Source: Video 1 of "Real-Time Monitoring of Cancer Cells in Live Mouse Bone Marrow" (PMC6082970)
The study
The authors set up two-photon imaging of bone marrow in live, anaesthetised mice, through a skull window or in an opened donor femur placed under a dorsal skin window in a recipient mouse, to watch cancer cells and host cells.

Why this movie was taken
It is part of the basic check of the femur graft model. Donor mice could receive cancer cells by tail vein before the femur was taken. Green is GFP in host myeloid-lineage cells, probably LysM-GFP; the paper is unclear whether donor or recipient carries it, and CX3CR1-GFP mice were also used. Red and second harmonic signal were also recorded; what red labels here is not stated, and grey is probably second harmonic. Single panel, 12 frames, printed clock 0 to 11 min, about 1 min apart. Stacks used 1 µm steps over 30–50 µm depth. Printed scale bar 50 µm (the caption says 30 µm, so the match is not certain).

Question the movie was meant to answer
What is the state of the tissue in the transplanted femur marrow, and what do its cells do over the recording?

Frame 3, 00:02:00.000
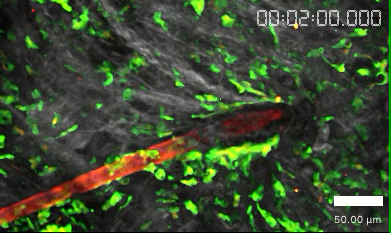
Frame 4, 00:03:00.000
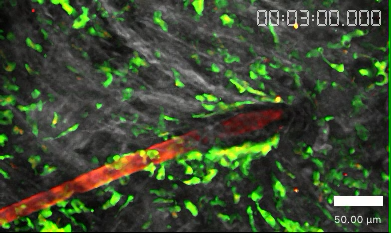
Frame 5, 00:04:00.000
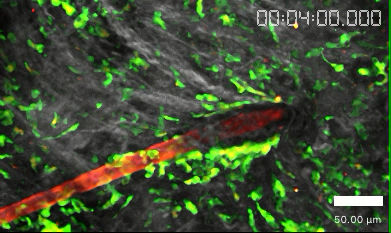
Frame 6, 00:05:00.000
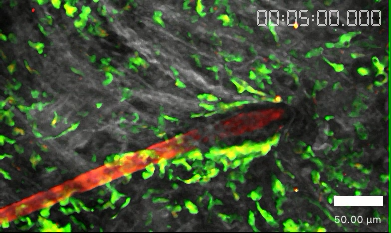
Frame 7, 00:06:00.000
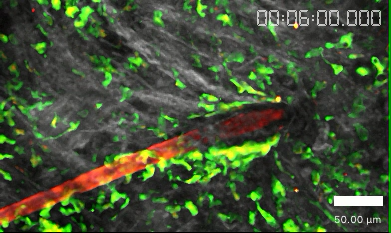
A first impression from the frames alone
Nearby myeloid cells consolidate along one edge within about five minutes, then plateau. Frames: separate rounded cells below the structure stretch, plant broad ends on it and become a nearly continuous fringe. The earlier measurement gave GFP cover along this edge of about 32% at 0 min, 52% at 7 min and near 50% afterwards, while the adjacent outer zone fell from 32% to 24%. Remote tissue and the opposite edge showed no comparable lasting gain. Established: neutrophils can cluster by relayed signals, and perifollicular clustering is reported (PMC11971313). Inference: short-range recruitment or adhesion has a limited local catchment, and the plateau may mean the edge fills or the nearby supply runs out. Attraction is unproven because other cells crawl elsewhere.

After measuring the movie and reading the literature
A few cells close a gap beside a hair
In one movie of a transplanted-bone window in a mouse, two immune cells closed a short gap along one edge of a red tube, and five of eight tracked neighbours moved toward it; the tube looks more like a hair than the dye-filled vessel the paper describes.

First, what is missing: cause cannot be tested here. There are no raw 3D stacks, no cell-type stain, no blocking experiment and no second movie of such an edge, and the site was chosen after it was seen.

What happens. Green cells form a dense mass along one flank of a red, club-ended structure. Beside it is a gap, and in frames 3–8 that gap closes. Within 6 µm of the edge, cover rises from 59 to about 85% (70 to about 86% after matching brightness) and holds. In the 12 µm zone the first reader's 32→52% is reproduced, but brightness-matched cover peaks at 71% and returns to 57%, and its gain is not unusual among random strips (p 0.17). The plateau therefore belongs to the innermost strip.

How many cells. The gain sits in about 18 µm, where cover goes 40→93%. Two cells reach the edge: one tracked from 12 to 1 µm, one read by eye as it stretches flat. Of 8 tracks lying 6–36 µm out, 5 approach, 2 stay and 1 leaves; a further cell at the edge drifts 7 µm outward. The mean lean toward the edge survives removing the fastest cell (0.51 ± 0.22 µm/min, p 0.044, or 0.0045 against an equally trimmed null). That went against my first reading, so local attraction stays open at about 27%. The proposed depletion of a local catchment does not fit: outer cover in the middle third falls by frame 4, before most inner gain, while the zone to its right gains 139→223 px. Some other edges also gained cover, transiently or late.

What the structure is. The paper labels red as dextran and uses the field to show a live graft joined to vessels. The S2 stack shows a round shaft ending bluntly in a dark sheath wrapped by collagen. Its red texture is static, and no second red tube appears in the planes listed. I infer a hair follicle in recipient skin; a LysM-eGFP skin paper names red hair shafts as autofluorescent. This is not proven, and dextran could also be present.

Prior work. Neutrophil clustering at follicles over hours is published for contact dermatitis. What is left as new is one minutes-scale example. The source paper does not report it.

Verdict. A small, real rearrangement of a few cells, with a weak lean toward the edge in 5 of 8 tracks and no demonstrated cause. Contact is unproven because the movie appears to be a projection.

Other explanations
1. Directed local attraction to the edge (chemokine, LTB4 relay or adhesion cue), about 27%. For: 5 of 8 tracks approach; lean survives leave-one-out; cells extend ends onto the edge; large flank mass. Against: site chosen after the fact, 8 tracks in 1 movie, 1 leaves plus cell C, lower cells still 19–21 px away at the end, no distant recruitment shown.
2. Brightness or depth change only, about 8%. For: red in bulb +28%, gain in the 12 px zone more than halves after matching (0.134→0.058, p 0.17). Against: middle third 40→93% with cells seen moving; SHG stable.
3. Vessel-wall adhesion or extravasation, as the dextran label implies, about 5%. For: Figure 1B label; GFP over the shaft. Against: blunt end, dark sheath, no other red tube, cells approach from outside.
Contact is unproven for all: the movie seems to be a depth projection, and in S2 single planes several cells lie apart from the shaft.

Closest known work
PMC11971313 (opened, passages): nearest. Contact dermatitis; dermal neutrophils migrate to hair-follicle regions, slow there and cluster within 3 h. Same: myeloid cells gathering at a follicle. Differs: hapten-inflamed, hours, many identified neutrophils. Left as new: only the minutes-scale, one-sided closing of an 18 µm gap beside a bone graft, in one movie.
PMC7066238 (opened, passages): LysM-eGFP multiphoton mouse skin with red autofluorescent hair shafts; not about clustering at follicles.
PMC11189170 (opened, passages): neutrophils near a femoral pin; volume near the sterile pin stays consistent, rises with infection. Different object.
PMC7372224 (abstract only): swarming with relayed signals; dense multi-cell swarms, unlike this.
PMC6456621 (abstract only): extravasation hotspots, relevant only if the tube is a vessel.

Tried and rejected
Dense optical flow was unusable (values such as 22 px per frame). Peak tracking breaks on elongating cell B. My first claim that cell A drives most of the lean was tested and rejected. The 0–12 px strip is weak against the null (p 0.06 fixed, 0.17 matched); the 0–6 px strip was chosen later. Control edges also moved: left shaft 0–6 px 15→39%, late; upper shaft 21→39%, back to 21%; flank 86→93%; upper bulb 8→13%. Closest-to-edge track C goes outward. Depletion of the outer zone as supply to the edge: rejected on timing and on the matching right-third gain.

